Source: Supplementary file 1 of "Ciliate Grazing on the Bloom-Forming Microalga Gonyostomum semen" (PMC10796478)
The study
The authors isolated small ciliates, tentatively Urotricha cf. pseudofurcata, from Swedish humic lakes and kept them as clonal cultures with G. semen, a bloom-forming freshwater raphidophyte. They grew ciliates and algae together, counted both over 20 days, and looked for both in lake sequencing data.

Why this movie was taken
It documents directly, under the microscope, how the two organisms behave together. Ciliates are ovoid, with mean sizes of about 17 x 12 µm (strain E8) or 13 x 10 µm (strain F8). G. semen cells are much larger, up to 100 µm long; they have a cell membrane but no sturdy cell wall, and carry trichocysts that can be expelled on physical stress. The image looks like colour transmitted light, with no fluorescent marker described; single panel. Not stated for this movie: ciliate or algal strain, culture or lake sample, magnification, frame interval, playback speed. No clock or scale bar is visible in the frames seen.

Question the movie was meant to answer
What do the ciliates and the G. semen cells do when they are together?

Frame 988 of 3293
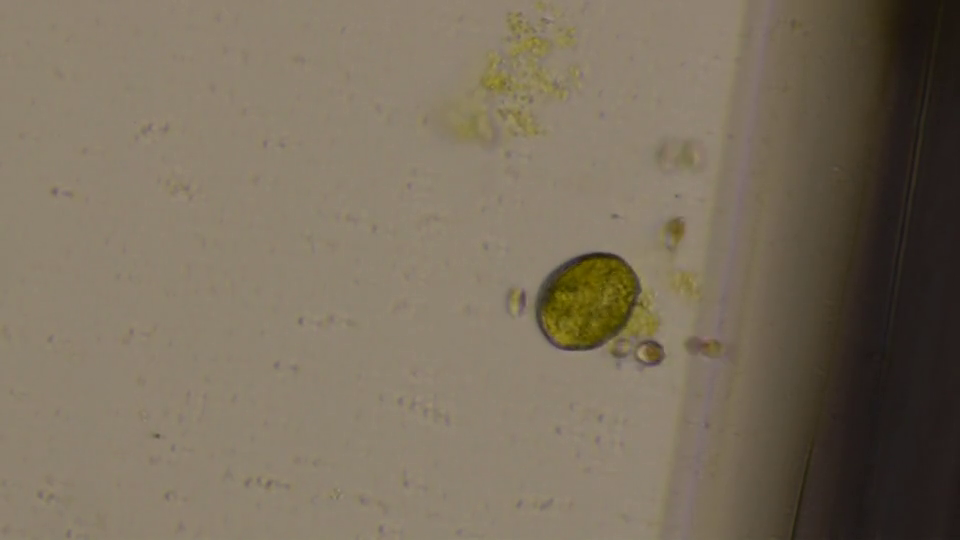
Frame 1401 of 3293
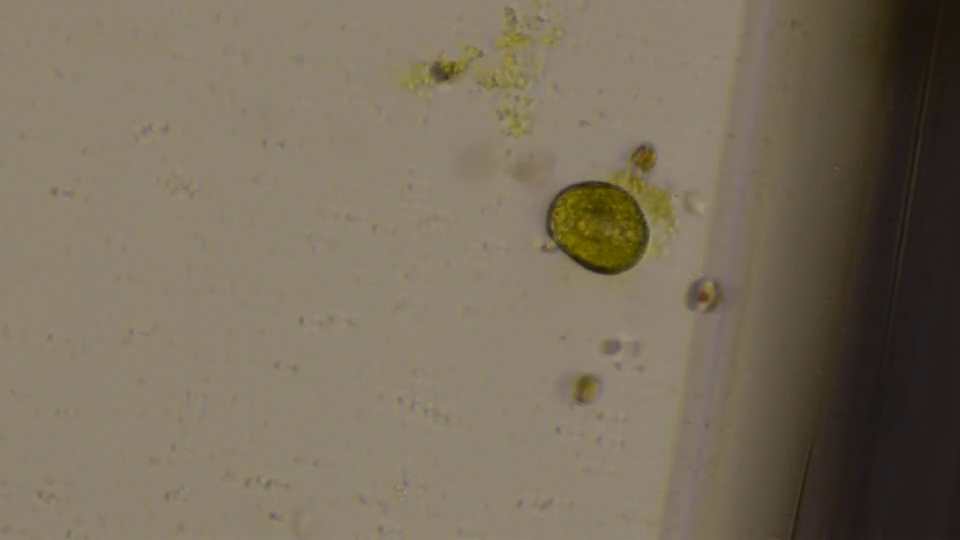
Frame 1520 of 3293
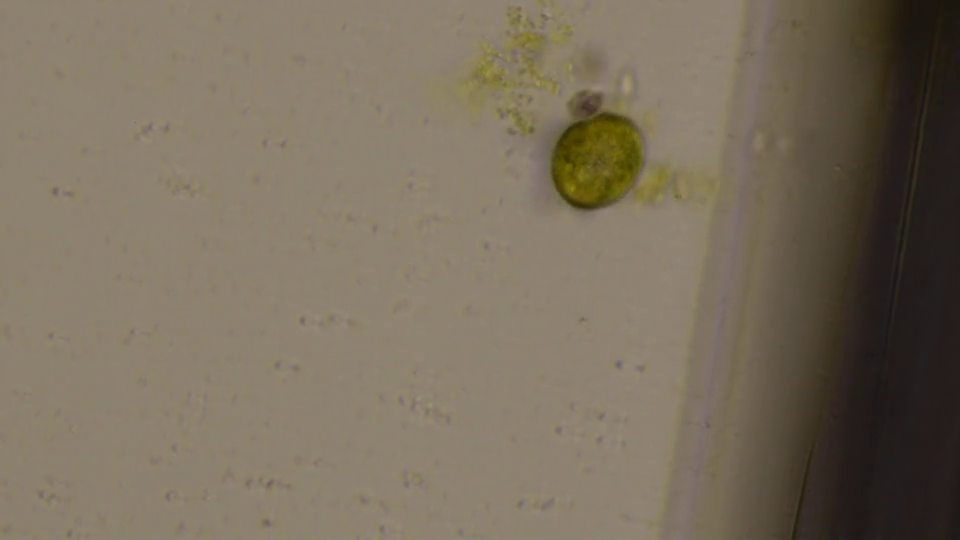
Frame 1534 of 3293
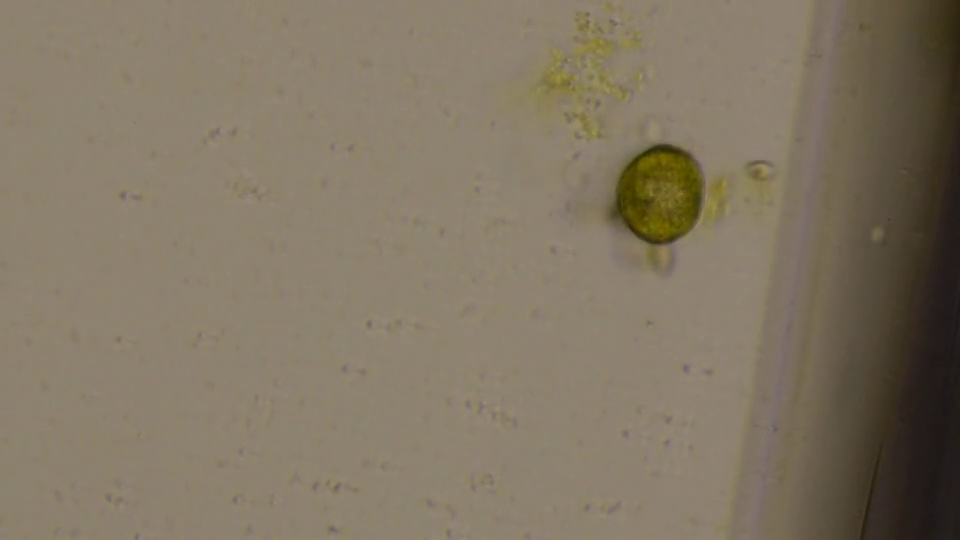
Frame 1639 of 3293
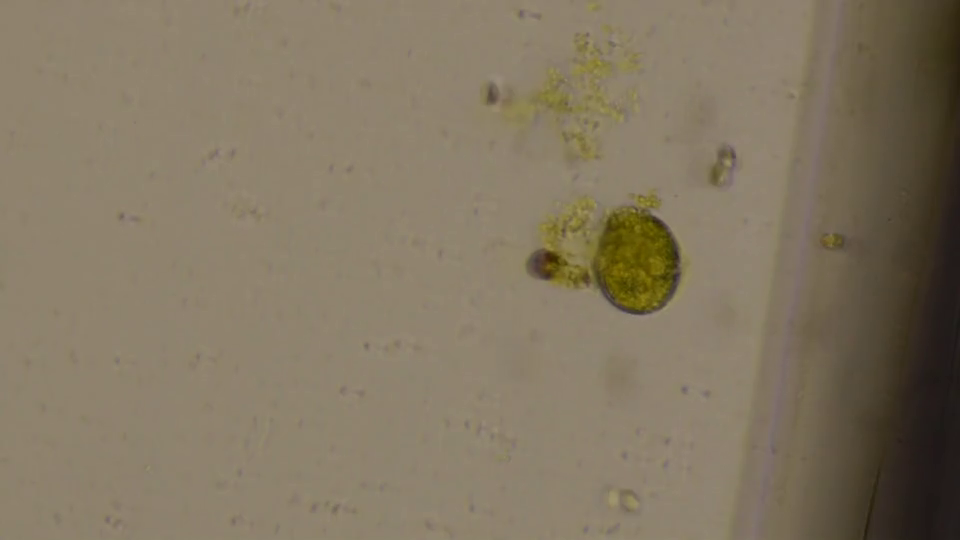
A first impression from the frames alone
An unwalled raphidophyte closes three wide wounds in succession, at rising cost. Seen: chloroplasts spill from a wide gap at 753, 1223 and 1693–1787, and each time a continuous dark margin is back later (about 941, 1401, 2059–2163) with a similar outline size. Per the notes, light absorption falls about a tenth or less in each of the first two episodes and about a third in the last, and the third closure takes more frames. Known: many cells patch membrane wounds by calcium-triggered vesicle fusion and cytoplasmic contraction. Inferred: the same kind of repair may act here, so one grazing death is a series of survived injuries. The background mentions no repair.

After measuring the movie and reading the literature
Alga appears to reseal between ciliate attacks
In one film of one wall-less freshwater alga under ciliate attack, the cell edge came back after three of four wide openings and the cell fell apart after the fourth; whether the returned edge was a sealed membrane was not tested.

No test in this film shows that the alga seals. That needs a dye which intact membranes exclude, added after apparent closure, and wounding with and without calcium to find the mechanism. What can be counted is this: in one cell, the edge came back after three of four wide openings.

Gonyostomum semen has no wall and is described as bursting when touched. The source paper says repeated ciliate attacks make it disintegrate and does not mention recovery. In the film a stretch of dark edge disappears, chloroplasts spill out, and an edge returns, three times. Edge contrast on the wounded side goes 0.141, 0.073, 0.187 for wound 1; 0.158, -0.069, 0.169 for wound 2; 0.122, 0.005, 0.249 for wound 3. The opposite side stays dark while each wound is open.

The three are not equally firm. Wound 1 recovers before the cell turns, but its gap was partial. In wound 2 only part of the contrast (0.064) is back before the cell turns at 1339-1345, so rotation is not fully excluded. In wound 3 a round internal body stays in place by eye while the ragged face smooths, but the complete dark ring is first seen at 2371, just after a focus step; at the cited 2059-2163 it is not complete. Two whole-perimeter indices follow the closures poorly. After closure 2 the cell moves about one length and back, which might be swimming, drift or pushing, and debris still surrounds it.

Rising cost is not a trend. Absorbance changes by -5%, then no net loss, then about a quarter; the outline shrinks 15-18% only at the third. Absorbance also rises at times when nothing is gained, so it is good to about 10%. Closure takes about 280, 225 and 400-730 frames.

The fourth opening, near frame 2460, never closes and the whole edge is lost. It shows what failure looks like, judged by eye.

A new boundary is the best reading. Active patching, passive rounding with a surface film and exposure of an inner boundary remain open, the last mainly for wound 3. The nearest work I opened is Stentor healing after bisection; Bryopsis protoplasm remakes its membrane. What is left as new is apparent repeated closure in a wall-less alga during grazing, in one cell. It deserves the dye test before any ecological claim.

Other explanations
1. Passive rounding of naked protoplasm with a surface film (about 35%). For: the smooth pale edge precedes the dark ring in wound 3. Against: nothing in this film; not testable here. A rival to mechanism.
2. An inner boundary is uncovered as an outer layer is shed (about 20%, mainly wound 3). For: the outline is 15-18% smaller afterwards, and the edge forms inside the old outline. Against: area is unchanged after closures 1 and 2.
3. Rotation or focus hides the hole (about 15% overall; about 30% for wound 2). For: turns near 985, 1339 and 1540, a focus step at 2365-2371, full recovery of wound 2 only after its turn. Against: wound 1 recovers before its turn; wound 2 shows partial recovery (-0.069 to 0.064) before its turn; fixed internal body in wound 3.
4. The spill comes from ciliates or older debris (about 2%). Against: material streams from gaps in this margin.

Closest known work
NEAREST: PMC8017755 (opened). Stentor closes bisection wounds in about 100-1000 s and contracts around or retrieves spilled cytoplasm. Same: very wide wounds in one free-living cell. Differs: a corticated ciliate cut by a blade, with a dye test of closure. What is left as new: apparent repeated closure in a wall-less alga during grazing.
PMC3252328 (opened): Bryopsis protoplasm survives 10-20 min without a membrane, then makes one. Differs: walled giant alga, slower.
PMC3646948 (opened): G. semen lacks a wall and bursts on physical stimulation; no repair in the passages read.
PMC8868398 (opened): raphidophytes shed their glycocalyx easily; no closure in the passages read.
PMC8616307 (opened): protists nibbling live cells; no algal repair in the passages read.
PMC3413670 and PMC5769656 (not opened, abstracts): repeated wounds in animal cells reseal faster.
PMC6223217 (not opened): review of single-cell wound repair.

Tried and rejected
Grey-rim index: no recovery for wound 2; judged confounded by yellow-green spill and oblique light, and replaced after the fact by the red-channel dip, so the choice of metric is not independent of the result. First segmentation included spill, redone. Scripts that failed or returned nothing: checks. 'Steadily rising cost' rejected: closure 2 has no net absorbance loss and was no slower than closure 1. 'Similar outline size' rejected for closure 3. Seconds not given: frame rate unknown. My earlier wording that the ring at 1549-1621 is separated from its spill is withdrawn.

